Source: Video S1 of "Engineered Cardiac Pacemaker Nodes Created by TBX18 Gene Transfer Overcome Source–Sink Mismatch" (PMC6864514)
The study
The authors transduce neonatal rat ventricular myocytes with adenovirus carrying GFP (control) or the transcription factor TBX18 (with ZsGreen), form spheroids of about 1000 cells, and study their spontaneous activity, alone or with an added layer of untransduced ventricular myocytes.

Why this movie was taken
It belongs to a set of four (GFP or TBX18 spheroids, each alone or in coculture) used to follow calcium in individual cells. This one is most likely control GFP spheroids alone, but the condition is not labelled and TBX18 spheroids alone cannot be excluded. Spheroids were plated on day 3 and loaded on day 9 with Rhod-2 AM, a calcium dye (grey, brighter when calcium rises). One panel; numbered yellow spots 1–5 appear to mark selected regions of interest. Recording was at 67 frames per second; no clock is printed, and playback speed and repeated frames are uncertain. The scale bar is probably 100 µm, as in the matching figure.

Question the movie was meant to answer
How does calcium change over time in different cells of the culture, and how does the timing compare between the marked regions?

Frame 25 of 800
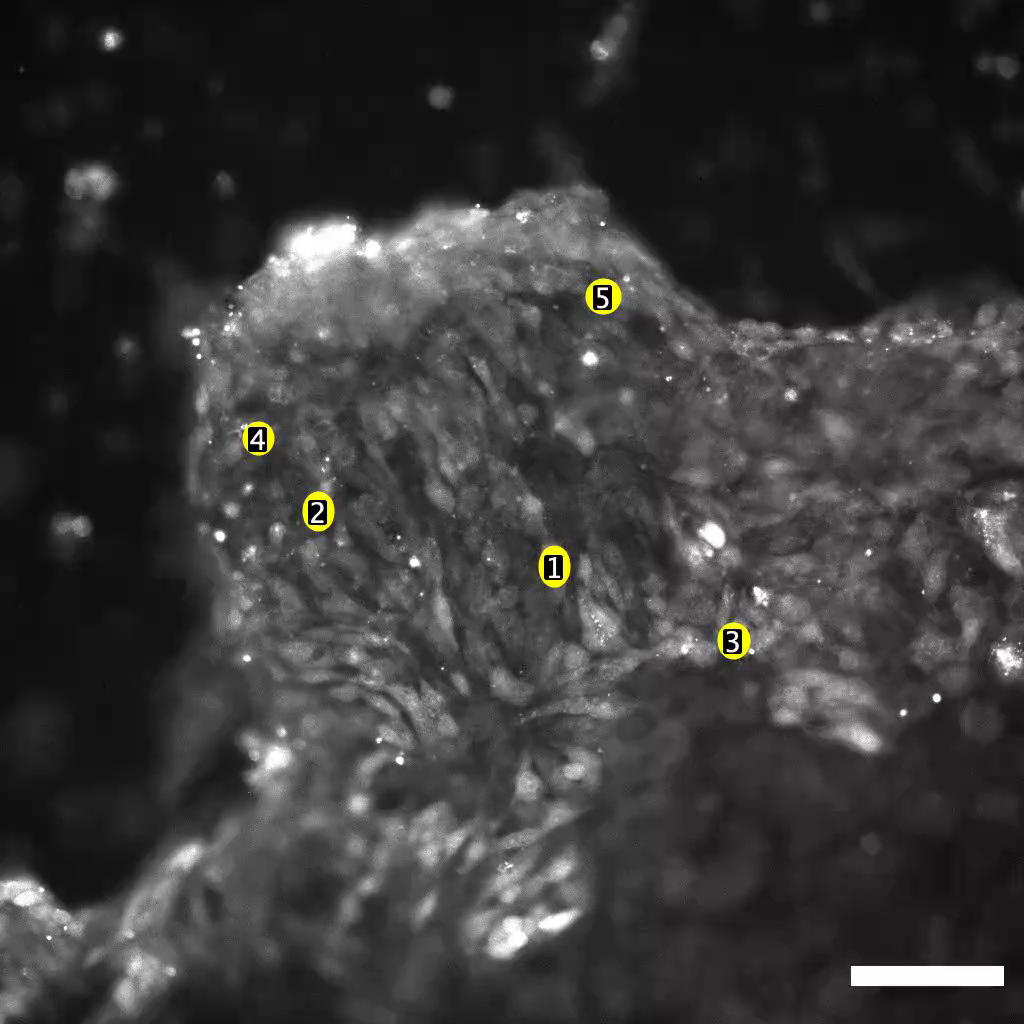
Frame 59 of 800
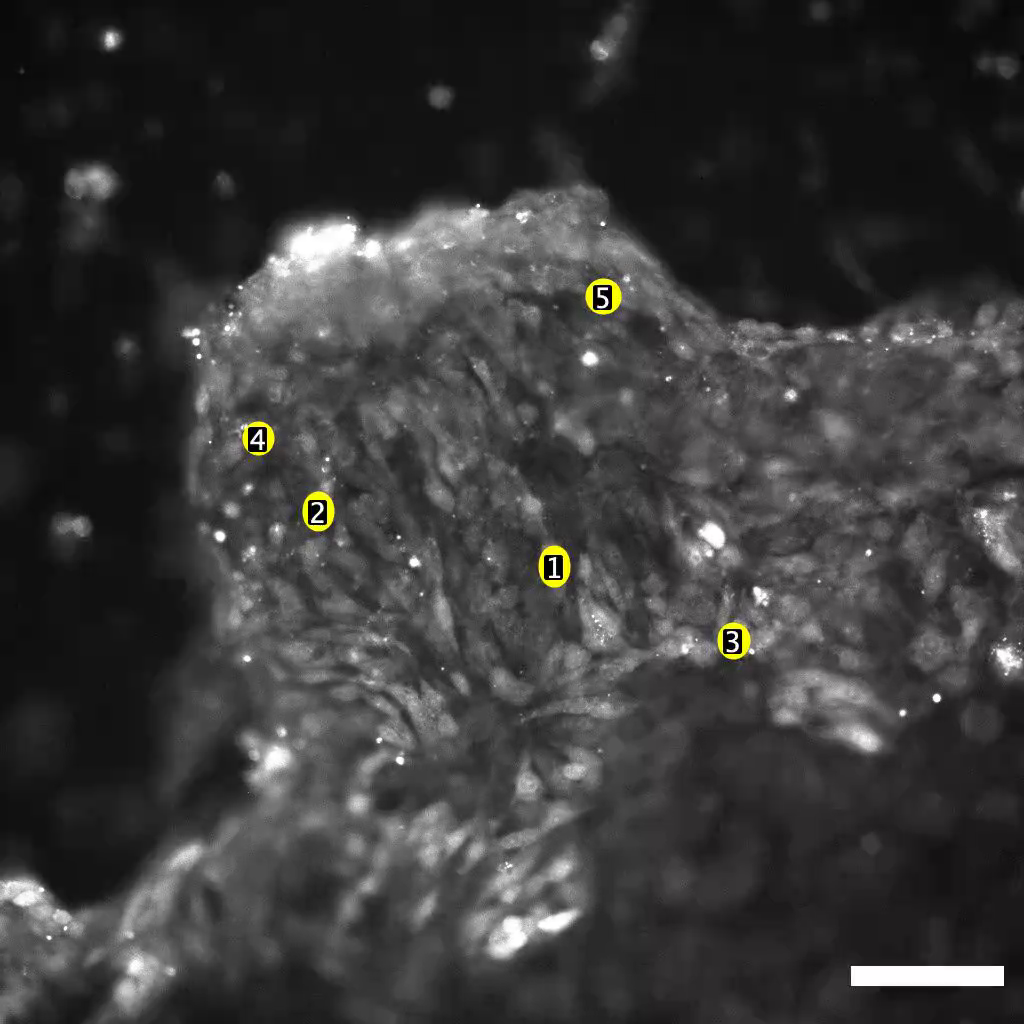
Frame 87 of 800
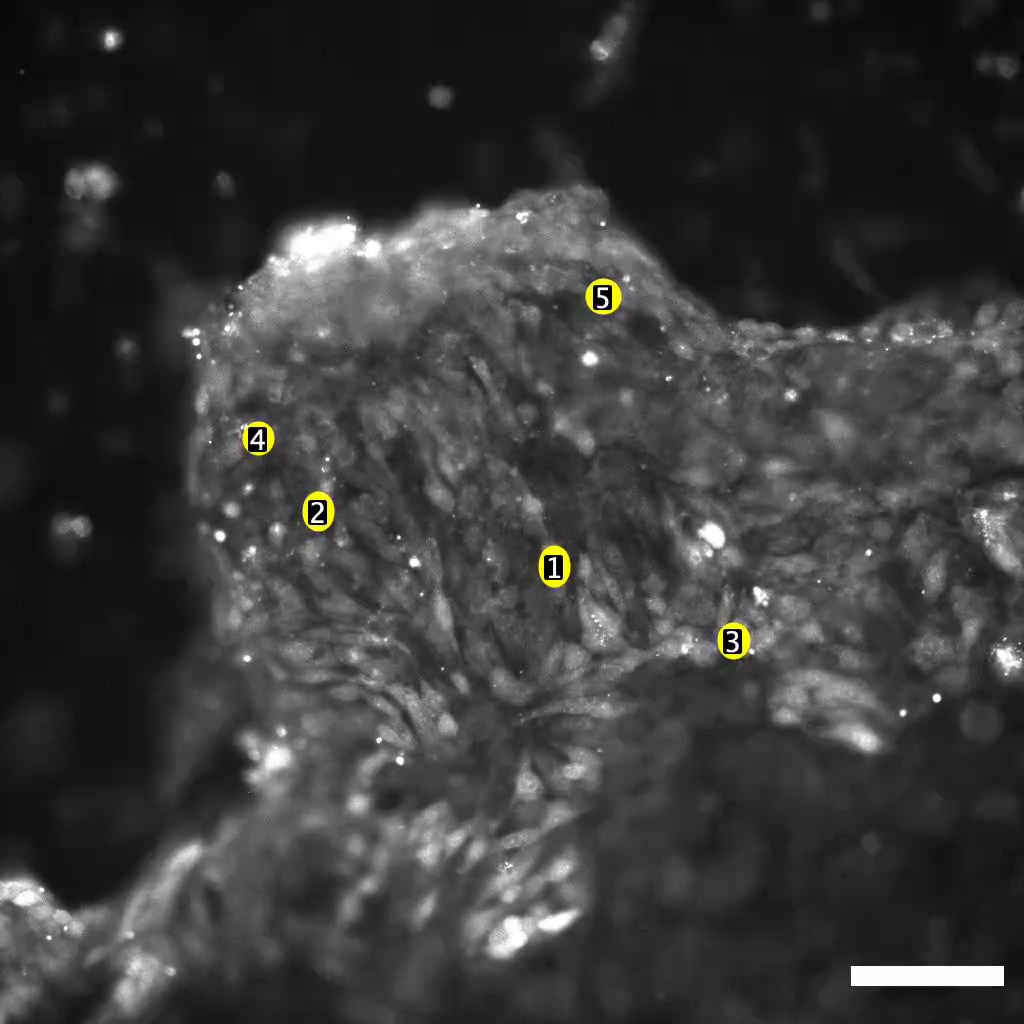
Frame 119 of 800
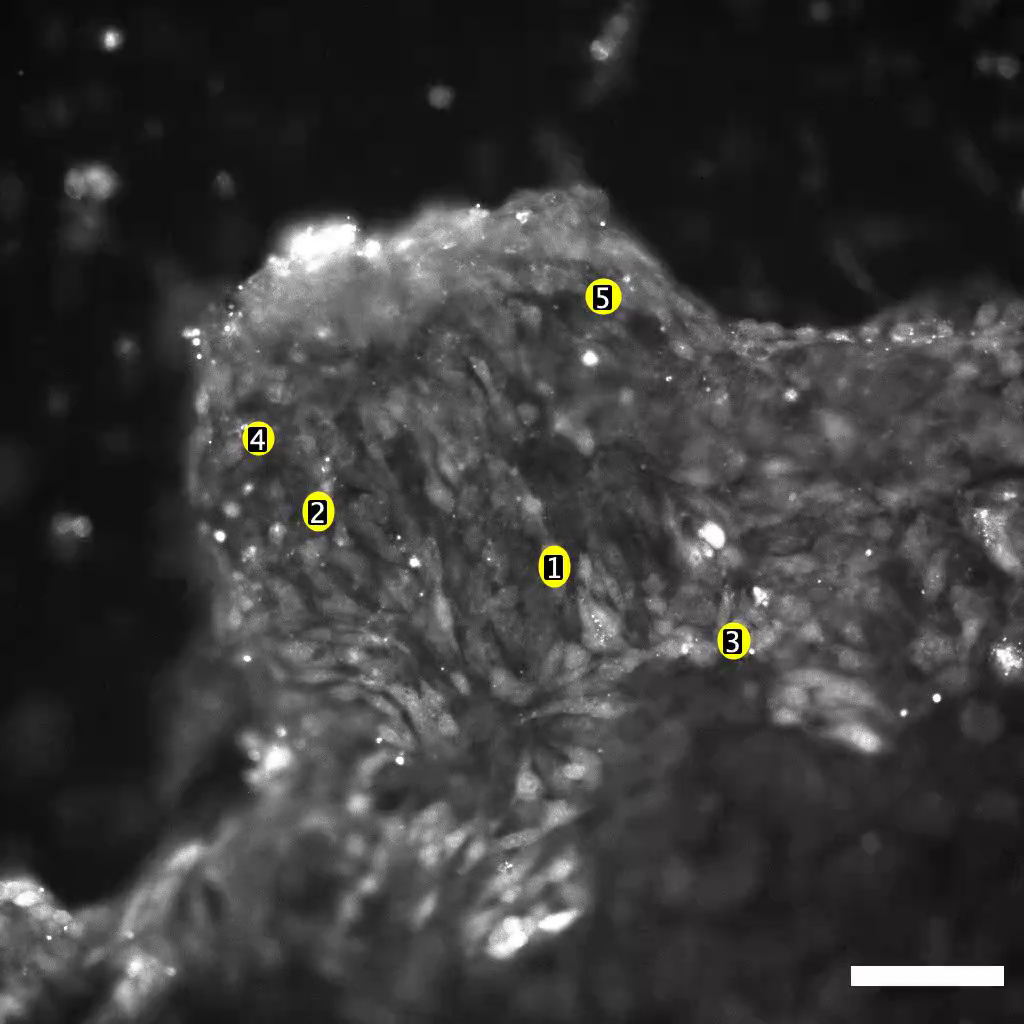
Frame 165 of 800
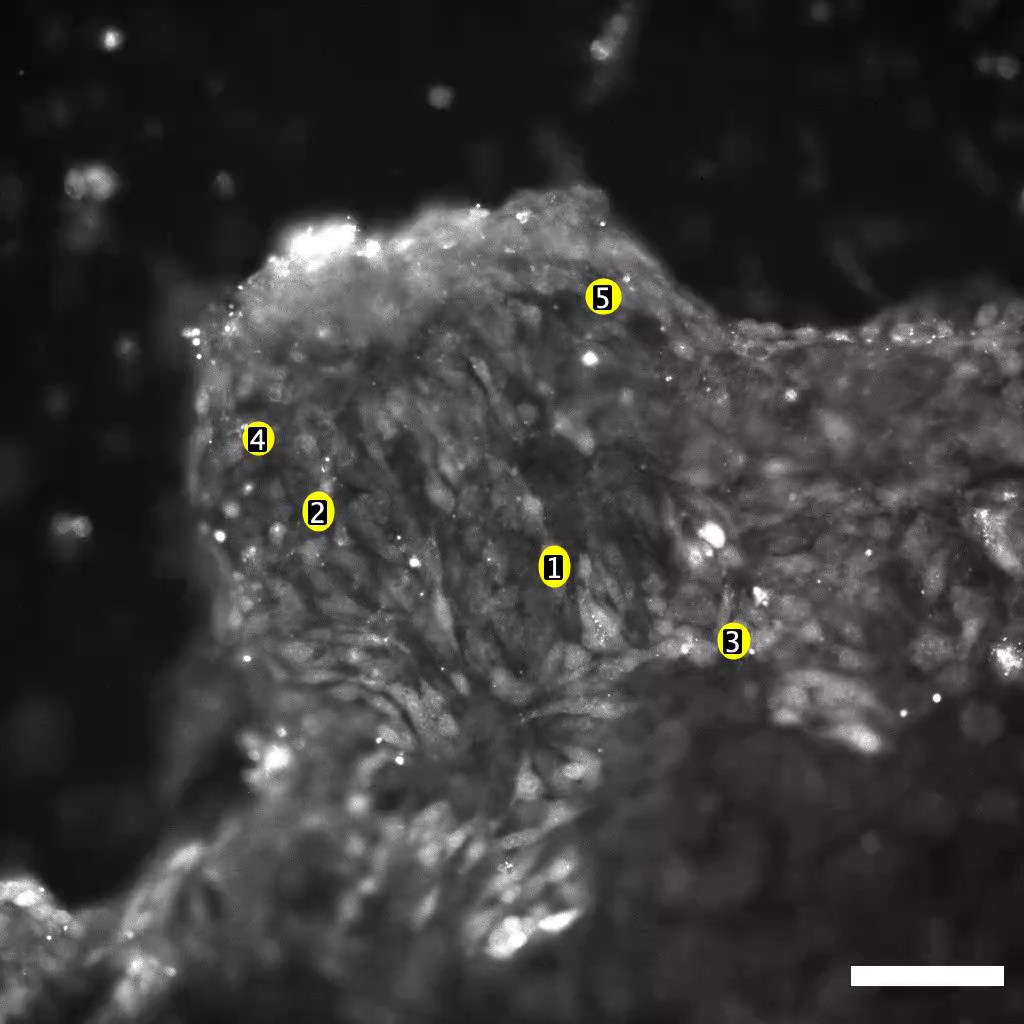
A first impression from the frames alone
Full-sized calcium transients stay trapped in single cells of a continuous-looking tissue. Local Rhod-2 rises reach about 25–28%, with cells pressed against the active one staying level. The notes put shared beats in the companion movies at about 12–24%, so the local events are not obviously smaller than a whole beat, although the two are not calibrated against each other. Sparks or partial leaks are therefore unlikely to explain the largest ones. Either whole cells release their stores without bringing neighbours to threshold, or cells fire action potentials that cannot leave them (exit block from weak gap junctions or an unfavourable source–sink balance). Touching pacemaker-like cells that fire strongly but privately would matter for a biological pacemaker, where coupling would then limit output more than automaticity does. The condition (GFP or TBX18) is unknown, so this link is a guess.

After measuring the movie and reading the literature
Pacemaker-like heart cells flash without their neighbours
In one patch of rat heart cells, which the paper's figure identifies as TBX18 pacemaker-like cells, calcium flashes stayed within about one cell width in 103 of 108 clear events, which fits the loss of synchrony the authors already report.

What is missing comes first. The claim of calcium transients trapped by failed coupling needs voltage imaging, pacing, dye transfer and staining of this field. None exists, so the cause stays open. What the pixels can show is where calcium rises and whether the surroundings follow.

The condition is settled. The field is the panel labelled sphTBX18, spheroid only, in Figure 4h; file s001 is the GFP panel.

Local events are real and confined. Of 108 rises above 12% at 61 sites, the ring about 18-29 um away rose more than 3% in 5, close to the random-time rate of 2.2%, and more than 5% in none. The same test in the three companions gave 235 of 240. Sites are uncorrelated at any distance, and close pairs show no excess by label permutation.

Several results narrow the first reading. 'Full-sized' fails for most: median rise 10%, against 21-32% for uncalibrated companion beats; only the largest, up to 37%, match. A test for one responding neighbour is limited by noise: 44 of 108 above 3%, against 34% by chance, so a weak response is not excluded. One strip event was followed by adjacent cells, without a repeatable order (9 of 77, 8.4 expected). Durations resemble companion beats, but only 63 of 108 events switched on within two kept frames and 23 of 108 took three or more. Store-release waves may therefore make up a share.

The paper already reports that TBX18 cells alone are asynchronous and that added ventricular cells mitigate this, with this field, traces and counts in Figure 4. It argues for low coupling from reduced Cx43 on days 14 and 21. Its own data also speak against coupling as the whole story on day 9: Cx43 was said to be comparable at day 8, conduction was then not slower, and waves still cross TBX18 spheroids in patterned cocultures, more slowly (Figure 6e). Non-myocytes around the myocytes (Figure 1c) offer a plain alternative: the quiet neighbours may not be myocytes, or may lie at another depth.

Desynchronised calcium in separated neonatal myocytes is known, as are mixed firing and silent cells in the native node. Synchrony in TBX18 cells has also been changed without a coupling change. What is left as new is a neighbour count from one field. It is a modest footnote to a published result.

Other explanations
1. Voltage-independent calcium release (waves) inside cells. For: 23 of 108 events spread over 3 or more kept frames; one travelling front along an elongated profile. Against: 63 of 108 near-simultaneous, beat-like durations. 0.35 for a substantial share. Voltage imaging is needed and not available.
2. Active myocytes separated by non-myocytes or lying at different depths. For: vimentin-positive non-myocytes surround the myocytes in day 4 spheroids (Fig 1c) and the authors note a different non-myocyte organisation with TBX18; widefield view; strip out of focus. Against: nothing measured in this field. 0.45 as a contributor, and then 'touching neighbours' is wrong.
3. Damaged, overloaded or poorly loaded cells. For: median 1 event per site. Against: repeated well-shaped transients at other sites; sphTBX18 viability is high on day 7 (Fig 1e). 0.15.
4. Hidden tissue-wide beat lost to compression. Against: same code finds companion beats in 235 of 240 events; paper's own sphTBX18 traces are unsynchronised. 0.03 for a beat of companion size; a subthreshold depolarisation is untested.
5. Focus or movement artefact. Against: positive, asymmetric, cell-shaped changes, small negative excursions at the main sites. 0.03.

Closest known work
Nearest: PMC6864514 (source, opened). Same field, same asynchrony, same coupling argument. Left as new: only the neighbour count (ring >3% in 5 of 108 events) in one field.
PMC3338611 (opened, passages): separated NRVMs have uncoupled calcium transients, confluent ones coordinated; 2-APB desynchronises confluent NRVMs; cites dominant-negative Cx43 desynchronising NRVM transients (Oyamada 2002, not opened). Same kind of phenotype, no TBX18.
PMC9780451 (opened, passages): model paper summarising native node imaging with cells of different rates beside silent ones (Bychkov 2020, not opened).
PMC6802647 (opened, passages): synchronous pacing of TBX18 monolayers changed by Opa1 knockdown without change in Cx43, Cx45 or conduction velocity, so synchrony can change without coupling.
PMC4244803: source-sink review, abstract opening only.

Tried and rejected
Tissue-wide hidden beat: not found; the code finds one in each companion. Ordered follow-up by neighbours: 9 of 77 against 8.4; near-pair excess absent by label permutation. Circular-shift excess: present at all distances, not specific to neighbours, probably from events excluded around keyframes. Sector test for a single responding neighbour: too noisy to decide at 2-3%. 'Most events switch on at once': withdrawn, 63 of 108. s003 event counts are low, probably because its beats fall near excluded frames; s001 random-time controls are high (about 0.3) because shared beats are frequent. A check returned nothing and was rerun as a check. Search for a TBX18-Cx43 paper found only related work.

